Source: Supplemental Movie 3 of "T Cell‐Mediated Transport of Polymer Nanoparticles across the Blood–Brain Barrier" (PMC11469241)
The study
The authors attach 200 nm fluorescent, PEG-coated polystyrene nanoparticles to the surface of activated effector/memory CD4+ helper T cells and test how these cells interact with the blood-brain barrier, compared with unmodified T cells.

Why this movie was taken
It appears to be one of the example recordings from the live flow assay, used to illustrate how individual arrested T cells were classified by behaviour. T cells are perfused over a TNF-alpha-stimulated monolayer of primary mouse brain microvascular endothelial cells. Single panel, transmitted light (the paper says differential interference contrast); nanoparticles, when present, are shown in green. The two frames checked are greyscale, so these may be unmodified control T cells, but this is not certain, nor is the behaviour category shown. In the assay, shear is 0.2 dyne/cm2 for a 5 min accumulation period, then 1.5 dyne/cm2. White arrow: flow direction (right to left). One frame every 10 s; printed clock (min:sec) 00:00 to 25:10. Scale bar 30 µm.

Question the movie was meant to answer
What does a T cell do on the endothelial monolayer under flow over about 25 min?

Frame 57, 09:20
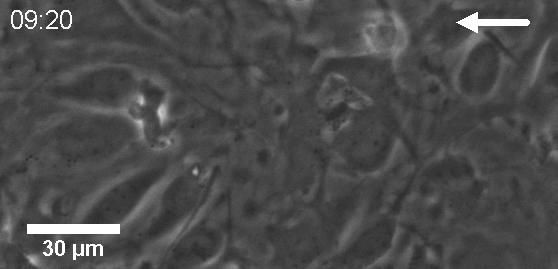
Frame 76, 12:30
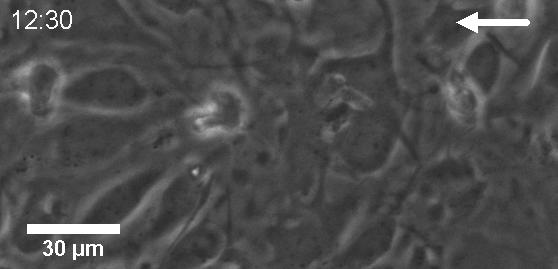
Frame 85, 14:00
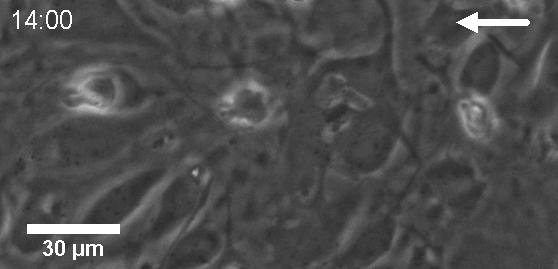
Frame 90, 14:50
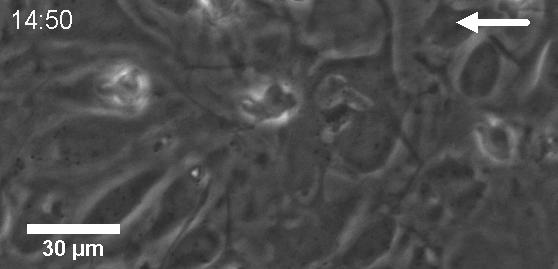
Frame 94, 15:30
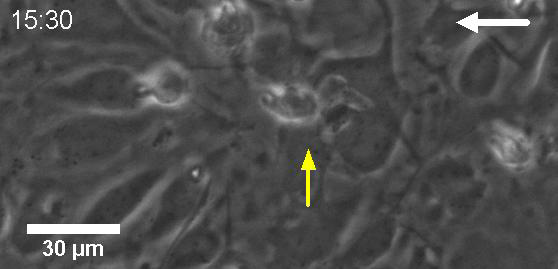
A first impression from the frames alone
Later T cells retrace stretches of the route an earlier T cell took. The notes describe each cell's heading but never overlay the tracks. The third cell at 23:40 to 25:10 follows nearly the stretch of endothelium the second cell used at about 09:20 to 11:30, some 14 min earlier, past the same nuclear region. The marked cell, on another route until 20:50, then joins the oblique path the second cell took at about 14:00 to 18:10 and leaves near the same place. By eye, the paths lie within roughly one cell width. The second cell rounds up at about 15:40 to 16:40 near where the marked cell brightens and ruffles at 23:00. Crawling corridors could come from patchy ICAM-1, chemokine or junction topography, or from material or altered endothelium left by the first cell. The shared upstream bias and the narrow field make some overlap likely by chance.

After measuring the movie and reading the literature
Brief overlap of T-cell paths, probably chance
Two T cells crawling on a blood-brain barrier cell layer passed within a few micrometres of places an earlier cell had crossed, but the paths mostly met at an angle and overlapped no more than randomly shifted paths can, in a test too small to rule out short shared lanes.

The first reader suggested that later T cells crawling upstream on brain endothelium retrace an earlier cell's path. I registered the frames and tracked the four crawling cells. The test the claim most needs, many tracks over the full field with adhesion molecules mapped, cannot be run on this crop. The weaker test that can be run did not support it.

The closeness is real in 2 of 2 named pairs. The third cell comes within 0.5 to 3 µm of the second cell's path about 14 min later, and the marked cell runs about 2.5 to 3 µm from it near the right edge about 7 min later. But only 14 of the third cell's 51 µm and 16 of the marked cell's 171 µm lie within 3.2 µm. The third cell meets the earlier path at a shallow angle and crosses it as the movie ends. The marked cell converges, runs parallel for about 16 µm, then parts. The shared rounding is not seen: the second cell brightens strongly there, while the marked cell is at its median brightness at 23:00 (156 against 155), apart from a small inner spot.

Against randomly shifted tracks, 0 of 2 named pairs pass p = 0.05: 0.053 for the third cell and 0.29 for the marked cell. Total overlap was 39 µm against a null median of 16 to 19 µm, p about 0.15. A third pair, the third cell's early track beside the marked cell's, crosses briefly without alignment and then runs 6 to 10 µm to one side. In one comparable movie of nanoparticle cells the overlap at that radius was zero.

What counts against my own reading: overlap is twice the null median, the third-cell pair is borderline, and simulated lanes show low power, 18% for a 15 µm lane and 68% for 50 µm. Short corridors are therefore not excluded, and I lowered the chance explanation to about 65%.

The movie is the control crawling example of Fig. S7. The flow text and all flow figures (Figs 8, 9, S7-S12) give behaviour categories and no path overlap. The nearest paper I opened reports neutrophil exit hotspots set by uneven ICAM-1 (PMC9827561), not crawling lanes.

Seen: brief closeness in four cells on one sheet. Untested: any lane, guidance cue or trail. The retracing claim is not supported here.

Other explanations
1. Fixed, short-range guidance by the endothelium (uneven ICAM-1, junction ridges, nuclear bulges): about 28%. For: uneven ICAM-1 sets neutrophil hotspots (PMC9827561, opened); C2 on B p = 0.053; A runs parallel to B for about 16 µm. Against: not above null; C1 and A part beside the same nucleus; Movie 2 overlap zero at R 3.2 µm. Untested: no ICAM-1 or junction label.

2. Trail or endothelial change left by the first cell: about 5%. For: first neutrophils raise adhesion of later ones (PMC10407253, opened). Against: no direct evidence in this movie; A and C2 approach from the side rather than joining at B's start. The movie cannot separate it from rival 1.

3. Tracking or registration error: about 2%. Drift is small after registration, and tracks agree with frames viewed by eye.

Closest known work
Nearest: PMC9827561 (opened, passages). Neutrophils under flow; overlays 40 crawling tracks and shows exit hotspots set by uneven ICAM-1. Same: successive leukocytes share places on one monolayer. Differs: neutrophils, exit sites rather than crawling paths. Left as new: only the untested idea of shared T-cell crawling lanes on brain endothelium; nothing is established here.
PMC10503216 (opened, passages): ICAM-2 lets neutrophils crawl against flow to hotspots; no path reuse in the passages read.
PMC10407253 (opened, passages): first neutrophils prime endothelium for a second wave; adhesion, not route.
PMC8121105 (opened, passages): CD4+ T cells on pMBMEC under flow; crawling distance and exit sites; no lane analysis in the passages read.
PMC11999694 (opened, passages): automated T-cell tracker on pMBMEC under flow that could run the needed test.
PMC6527389 (abstract only): CD4+ T cells migrate upstream on ICAM-1.

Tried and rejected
Radii 3.2, 4.8, 6.5 and 10 µm, with and without a heading condition: lowest p = 0.08, uncorrected. Shift range 0-100 px made no difference. Pair tests: p = 0.053-0.35, uncorrected; the pairs were picked because they looked close. Frames 95-127 of the C/D contact merged in segmentation and were left out; C's identity across it was judged by eye. A simulated-lane power check showed my first two planted lanes were too flattering.

